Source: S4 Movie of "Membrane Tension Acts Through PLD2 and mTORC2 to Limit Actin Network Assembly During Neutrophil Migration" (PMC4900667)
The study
The authors use neutrophil-like differentiated HL-60 cells to ask how plasma membrane tension and actin assembly influence each other during polarity and migration. They knock down candidate signalling proteins with shRNA and measure tension, actin and movement.

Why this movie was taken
It shows cells stably expressing an shRNA against phospholipase D2 (PLD2); separate movies show control (nonsense shRNA) and Rictor shRNA cells. The single grey channel is Hem1-GFP, a subunit of the WAVE2 complex, which promotes actin nucleation; brighter signal means more Hem1-GFP near the glass. Imaging is TIRF, which shows the cell's basal surface. By the methods, cells were plated on fibronectin-coated glass with 100 nM of the chemoattractant fMLP, present uniformly; no osmotic shock is mentioned for this movie. One panel, several cells. Printed clock (min:s) runs from 00:00 to 06:45; the interval is not stated, but the frame count suggests about 5 s. Scale bar 10 µm.

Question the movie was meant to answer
Where does the WAVE2 complex appear on the basal membrane of PLD2-knockdown cells, how much of the cell does it cover, and how does this change over time?

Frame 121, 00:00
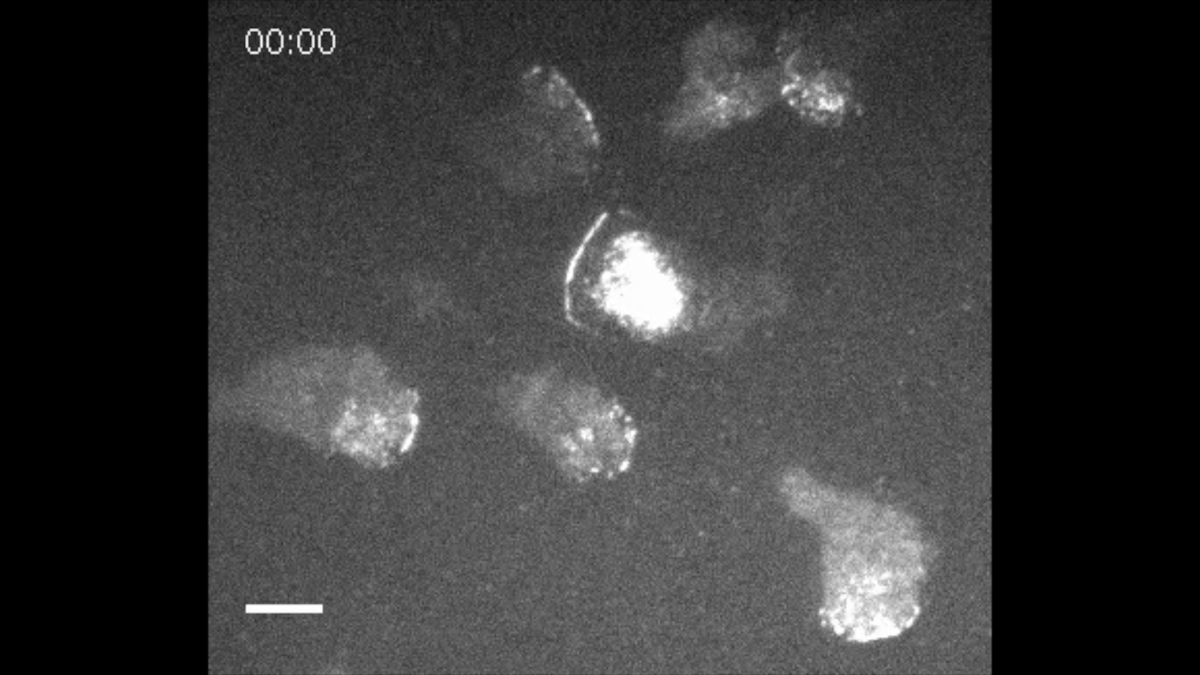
These neutrophil-like cells crawl by pushing out a front of branched actin. Chemoattractant receptors activate Rac, which recruits and activates the WAVE2 complex at the membrane, and WAVE2 in turn switches on Arp2/3. In neutrophils, WAVE2 is known to cycle on and off the membrane in propagating waves, and rising membrane tension is thought to restrain the front and keep it single. PLD2, a membrane enzyme that makes phosphatidic acid, is a candidate link in that feedback. Its knockdown tests whether WAVE2 recruitment is still confined.

At the start, most cells are already polarised, each with Hem1-GFP concentrated at one end and a dimmer body or tapering tail behind. Their fronts point in different directions, as expected when uniform fMLP gives no directional cue and each cell breaks symmetry itself. WAVE2 takes several forms: a thin, continuous arc in the central cell, a short line at the edge of another, and scattered puncta extending several micrometres behind the margin in others. The central cell also has a saturated patch separated from its arc by a dim zone. This could be massive basal recruitment, or partly high expression and cytoplasm close to the glass. One frame cannot show whether these zones are expanding, nor whether they are abnormal without the control.

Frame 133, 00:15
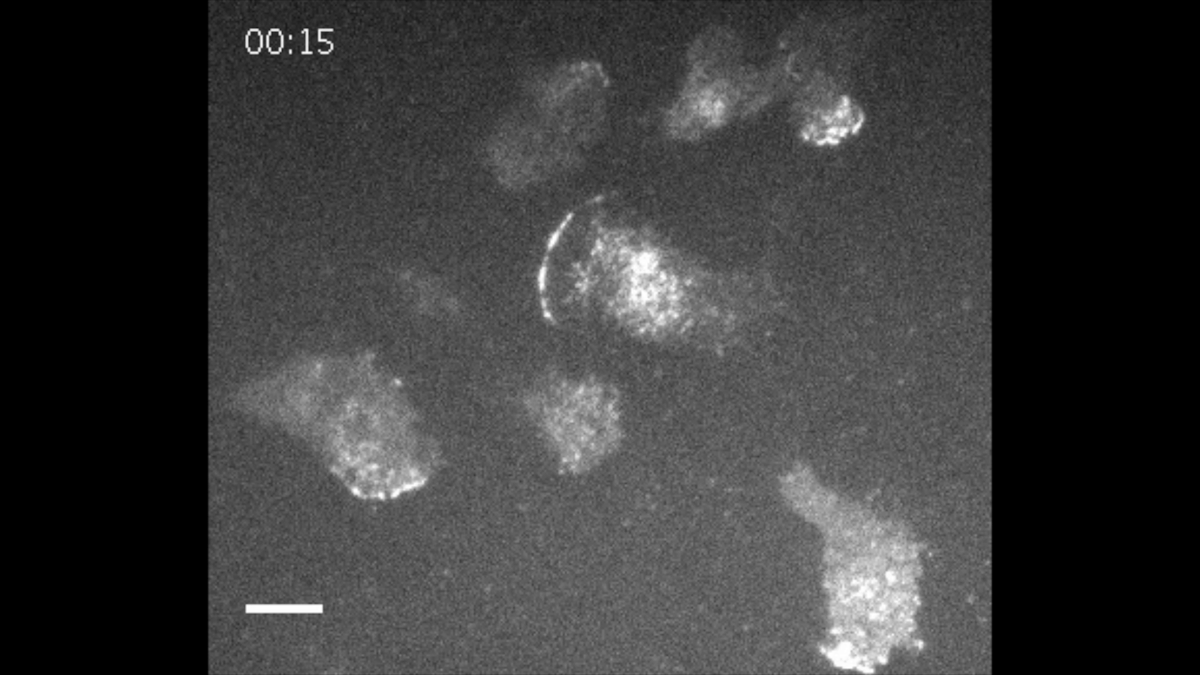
The cells are rebuilding their fronts within seconds, as expected if WAVE2 is continually recruited to the membrane and shed. In the central cell, the Hem1-GFP arc stays thin while advancing about 3 µm, so recruitment keeps pace with the protruding edge. Behind it, the saturated patch dims and breaks into puncta, some nearer the arc. This rapid loss makes high expression alone an inadequate explanation, leaving WAVE2 release or the basal membrane lifting from the glass. The lower right cell, bright across its base, also carries a marginal line at the end away from its tail and pushes that end forward nearly 4 µm.

The left cell turns: its side line gives way, after briefly coexisting with new recruitment, to an arc along an adjacent edge. Probably the new site outcompetes the old as actin-dependent inhibition clears spent WAVE2, a mechanism established in dHL60 cells [PMC8185649]. The lower middle cell loses its marginal puncta and its footprint shrinks, suggesting a stalled front. The upper left cell's arc also fades, while the far upper right cell's puncta gather at one edge.

PLD2 knockdown has thus not abolished WAVE2 turnover or front formation; no cell shows sustained spread around its perimeter yet.

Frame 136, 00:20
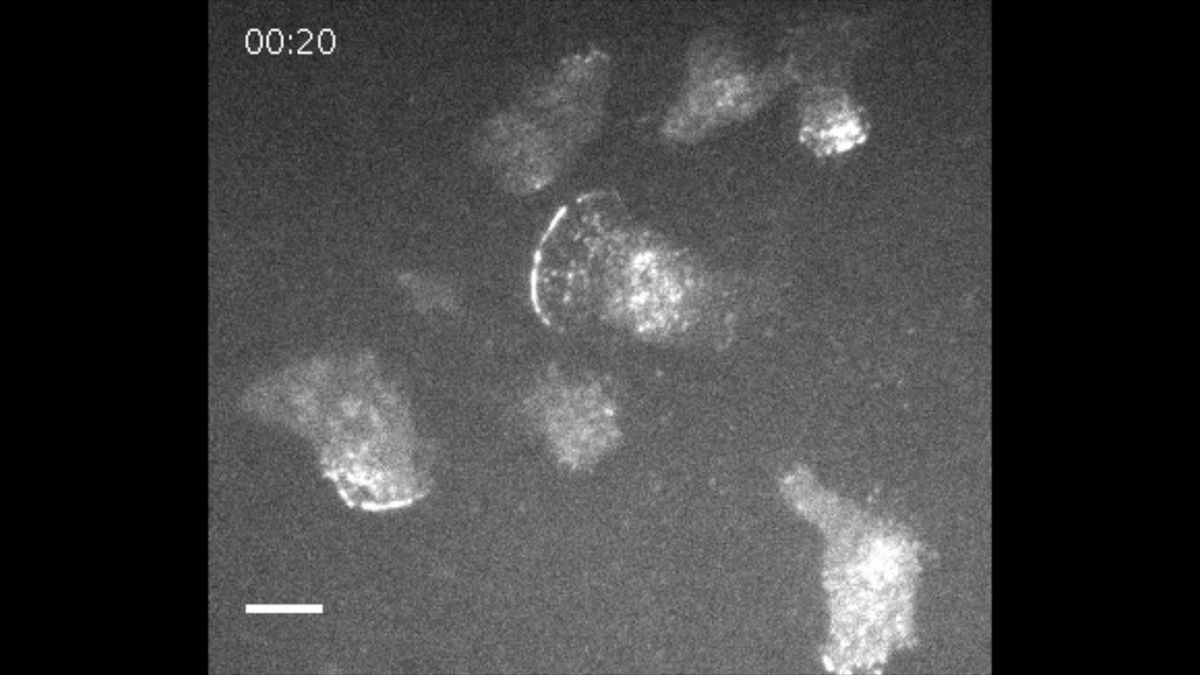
The left cell is now building the same kind of front as the central cell. WAVE2 gathers in a thin line at the protruding edge, and the membrane just behind it is largely cleared. Its Hem1-GFP arc moves outward by roughly 1 µm in 5 s and extends around the adjoining corner, with a narrow dim strip opening between line and puncta. Newly pushed-out membrane probably recruits WAVE2 at its tip while the complex behind is released, though a thin lamella holding little fluorescent cytoplasm would also look dim.

The central cell's arc advances by a similar distance, and a weaker segment extends along its upper shoulder across a small gap. The front is therefore widening as well as advancing. Behind it, the mottled Hem1-GFP resolves into separate puncta, consistent with patchy release or residual assemblies.

The upper left cell keeps weak puncta at one end and shows a faint spot at the opposite end, too brief to call a second front. Recruitment remains mostly one-sided in the strongly polarised cells.

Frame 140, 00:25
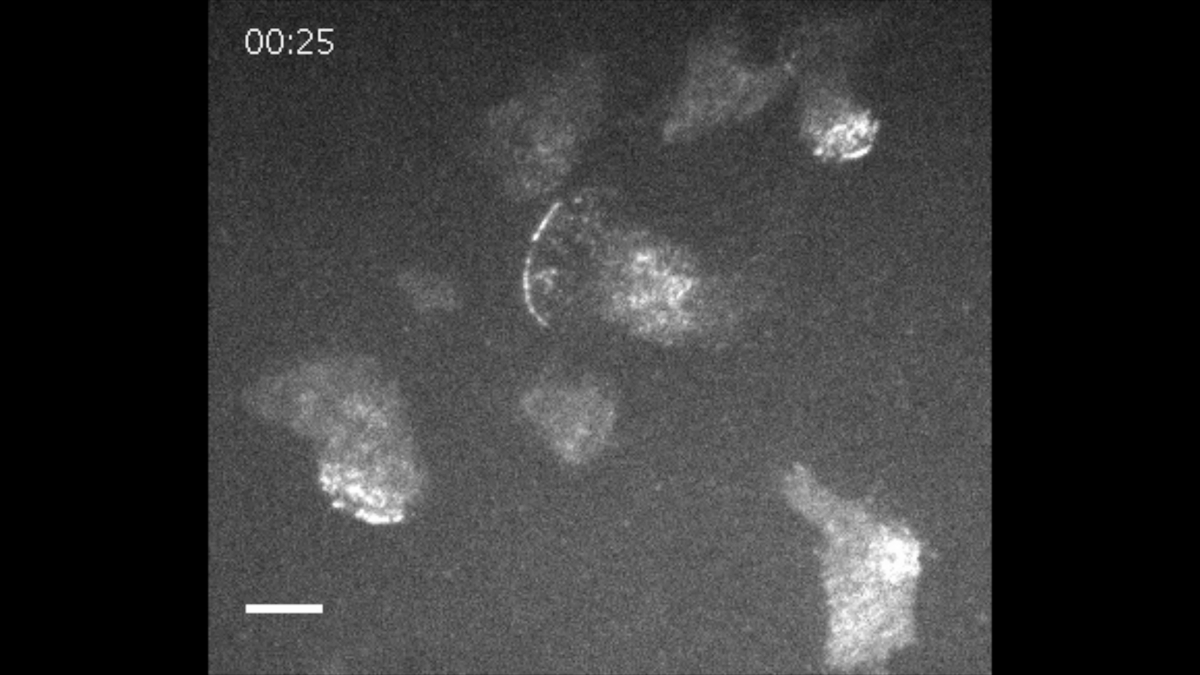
The fronts keep advancing while the WAVE2 line along them is repeatedly assembled and lost, so protrusion can continue though its nucleator is short-lived. The central cell's Hem1-GFP arc moves out by about another micrometre but becomes thinner and more beaded. Its shoulder segment breaks down to faint spots, so the widening I described did not last. Most puncta behind the arc fade, leaving a small branched cluster, as expected if WAVE2 is released once the tip has moved on.

The left cell's front also advances, by 1 to 1.5 µm, yet its line shortens, losing the stretch around the corner, and bright patches still lie close behind. It is therefore less cleared than I suggested. The far upper right cell condenses some of its puncta into a short line at its leading margin.

The lower right cell loses the marginal line that had led it, and a broad patch brightens instead on a flank nearer its tail: its polarised front is giving way to basal recruitment. The upper left cell loses the spots at both ends, so no second front formed. Without normal PLD2, recruitment at the other fronts remains local and unstable, with no spread around the perimeter.

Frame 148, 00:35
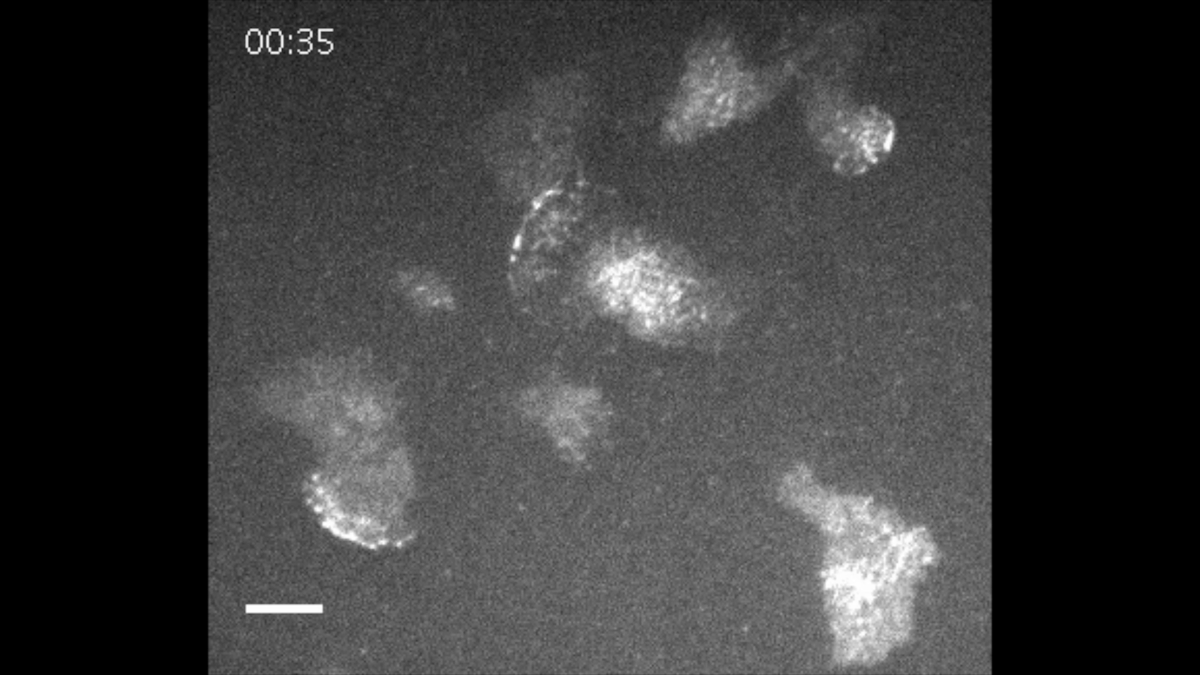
The migrating cells are steering by shifting WAVE2 recruitment along the front, adding it on one flank while losing it on the other. In the central cell, the Hem1-GFP arc advances about 2 µm, first breaking into beads, then losing its lower stretch as the upper shoulder line re-forms with fresh puncta behind it. The far upper right cell moves its line from one margin round to the next as its footprint shifts that way. A propagating WAVE2 wave, excited ahead and inhibited behind, would explain both turns.

The left cell instead broadens its front into a beaded crescent around both corners, advancing 2–3 µm. The patches behind it largely clear, so the release I doubted at 00:25 was only delayed.

The lower right cell's bright zone moves from one corner into its body without forming an edge line, and the upper middle cell brightens diffusely. Either could reflect WAVE2 recruitment or closer contact with the glass. Recruitment to edge lines remains one-sided despite PLD2 knockdown.

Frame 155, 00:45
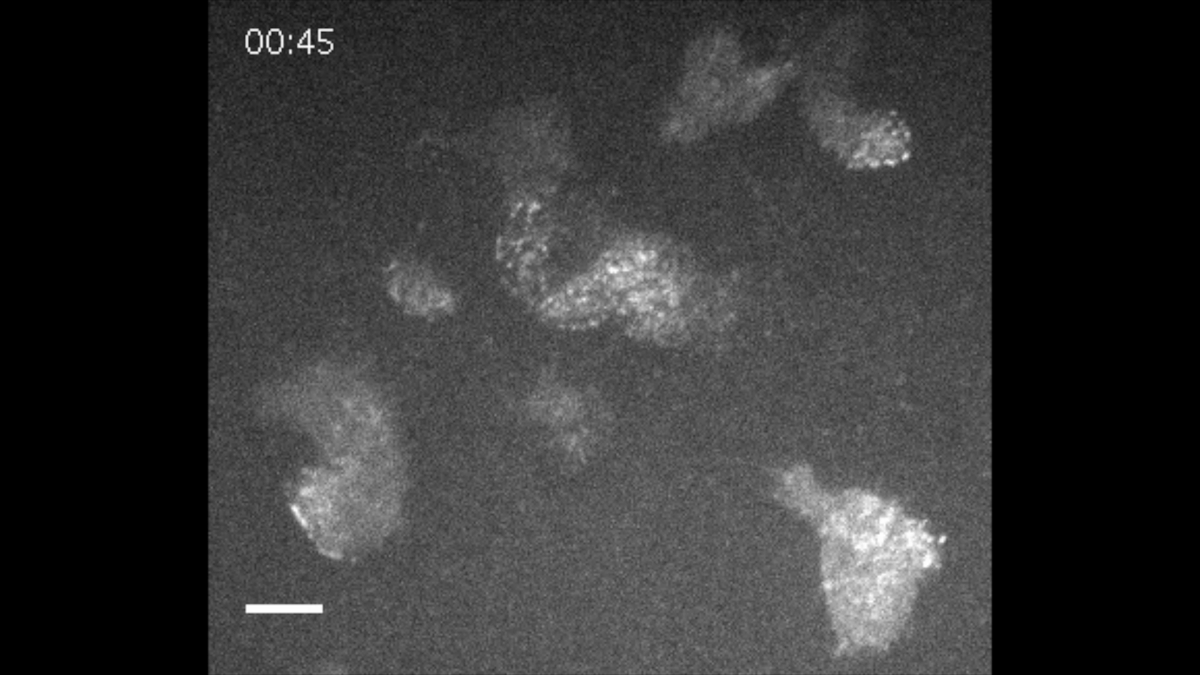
The fronts keep moving while their WAVE2 lines come apart, so protrusion probably runs briefly on actin already nucleated or on the scattered WAVE2 that remains. The central cell's Hem1-GFP arc shortens, then breaks into a band of puncta several micrometres deep, yet its edge gains nearly 2 µm. The far upper right cell also advances about 2 µm as its line gives way to puncta around the tip.

From the central saturated patch, a lobe with a punctate margin reaches about 6 µm toward the arc, bridging the dim zone on one flank. That speed suggests spreading recruitment or membrane settling onto the glass more than protrusion alone. Arc and patch could also be two touching cells, so my single-cell reading is uncertain.

The left cell's broad crescent collapses from one end to a short line on the opposite flank, which advances about 2 µm. The widening was transient, and the cell is turning again. Despite PLD2 knockdown, recruitment in this cell narrows rather than spreads.

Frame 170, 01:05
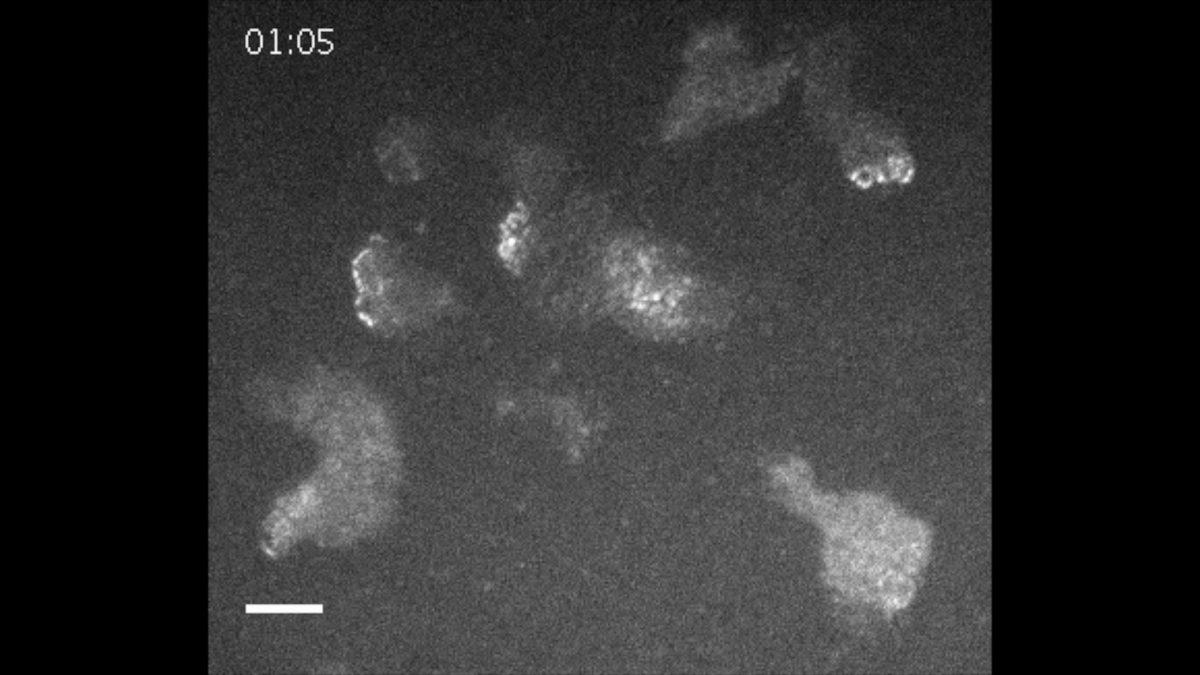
The cells are gathering scattered WAVE2 back into compact fronts, and one builds a new front in about 15 s. The small cell above the left cell begins with weak Hem1-GFP puncta along one side. These strengthen on two bulges, then join into a nearly continuous line roughly 10 µm long as the edge advances about 4 µm and the body behind dims. Several recruitment sites probably spread and fuse, since membrane-bound WAVE2 is known to recruit more [PMC8185649]. The upper left cell puts out a thin, dim process at 00:45, and a small ring of puncta appears by 00:50 about 13 µm from its body, probably a new front of the same cell reaching the glass.

The far upper right cell's puncta condense at its tip into ring-like clusters up to 3 µm wide. These could be small expanding waves with cleared centres, or WAVE2 around membrane folds.

The central arc's puncta collapse into a dense patch whose edge hardly advances, while the lobe bridging toward it fades, so that connection was transient. The left cell flashes a basal patch, loses its line and extends a narrow, punctate lobe. The lower right cell loses its marginal puncta, and the end that led it until about 00:20 withdraws some 7 µm, so losing its edge WAVE2 was followed by retraction there. Despite PLD2 knockdown, most recruitment is still local.

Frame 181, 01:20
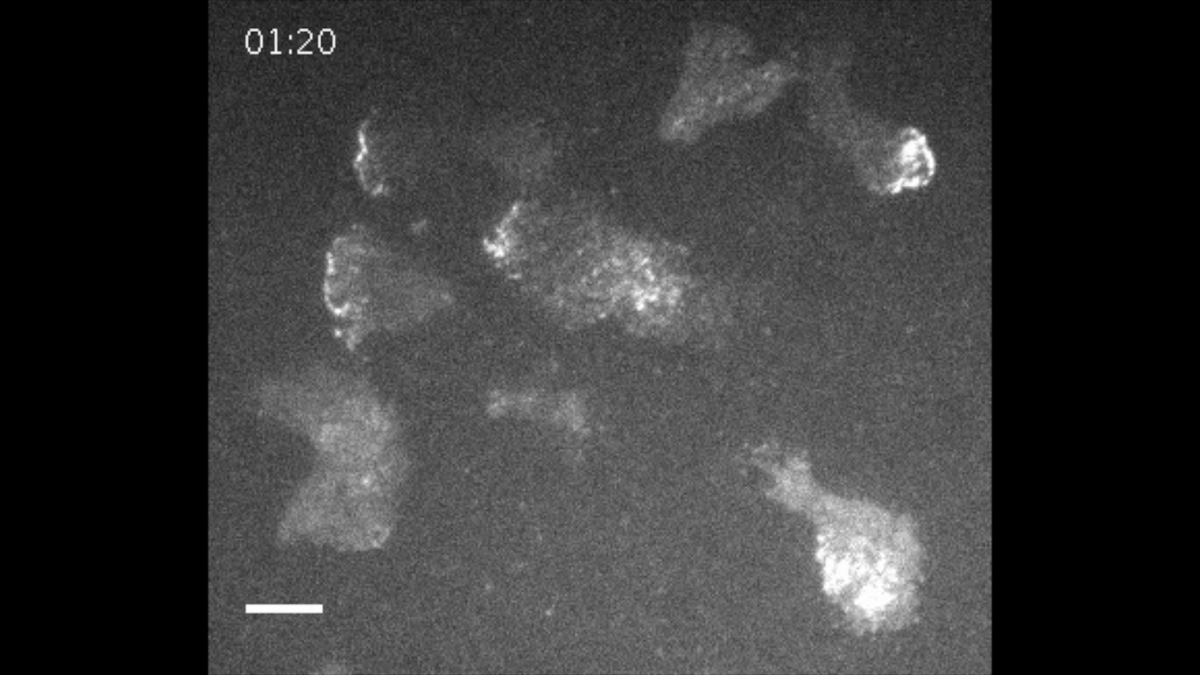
Separate WAVE2 assemblies are joining into single fronts in some cells, while the lower right cell recruits across much of its base. The upper left cell shows the order best: weak Hem1-GFP puncta first ring much of its margin, persist on only one side, then fuse into a 10 µm arc as that edge advances about 3 µm. Probably the sites reinforce their neighbours and outcompete distant ones, so PLD2-depleted cells can still select one front. The far upper right cell's rings likewise give way to a dense cap at its advancing tip.

In the lower right cell, a patch near one margin expands within 10–15 s over roughly half the body, with little protrusion. Its mottled texture favours spreading recruitment, though closer glass contact could contribute.

The left cell's signal shifts from its lobe across the body and fades as the lobe retracts, so that front failed.

Mottled Hem1-GFP refills the zone between the central patch and its front; the link I called transient has returned, favouring one cell.

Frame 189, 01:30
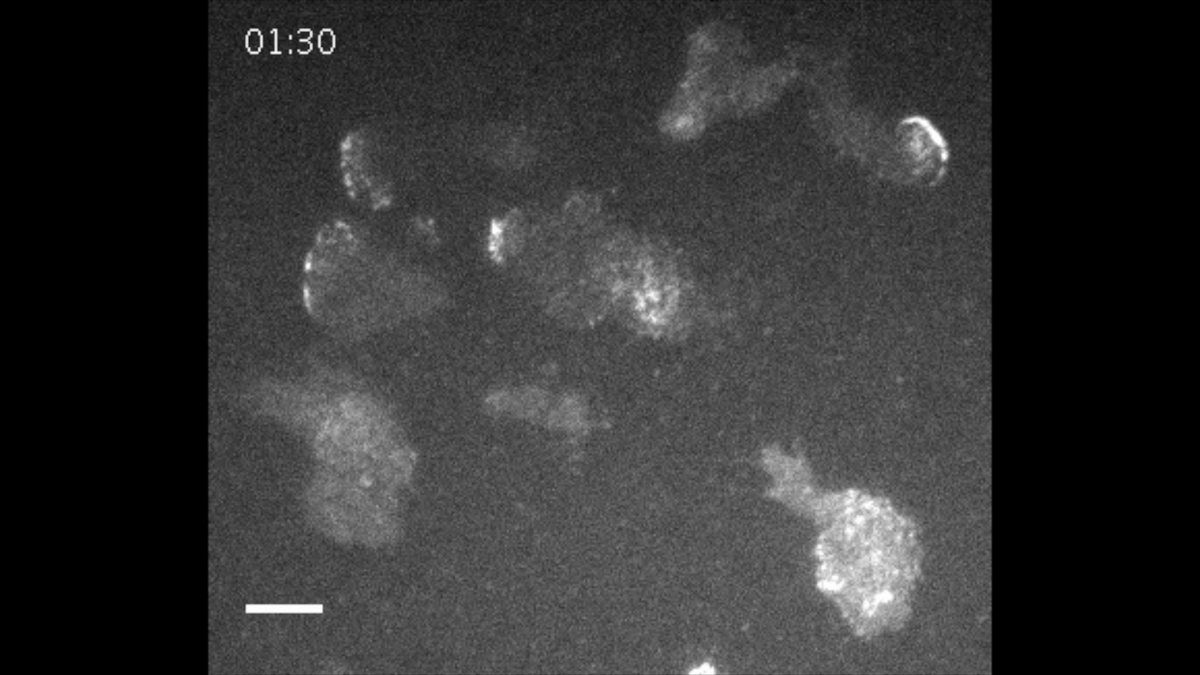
The fronts are renewing their WAVE2 as they advance, probably because the complex is re-recruited at the newest edge while older assemblies are shed. The far upper right cell shows this best: Hem1-GFP leaves the lower side and interior of its cap within 5 s, then concentrates in a thin, continuous arc on the opposite flank. The tip advances about 2 µm toward that flank, so the cell is turning.

The small cell above the left cell pushes forward nearly 3 µm. Its line first becomes smooth, then beads and loses its lower end. The upper left cell's arc also splits into puncta, yet its edge gains about 2 µm; a continuous line is not needed for brief advance.

In the lower right cell, Hem1-GFP spreads from half the base to nearly all of it by 01:25, then resolves into patches near the margin. The total signal barely changes, so WAVE2 is being redistributed rather than lost. The outline barely moves, so this broad signal is not driving net protrusion.

The central front compacts without advancing, and the refilled zone behind it dims again, weakening that evidence for one cell.

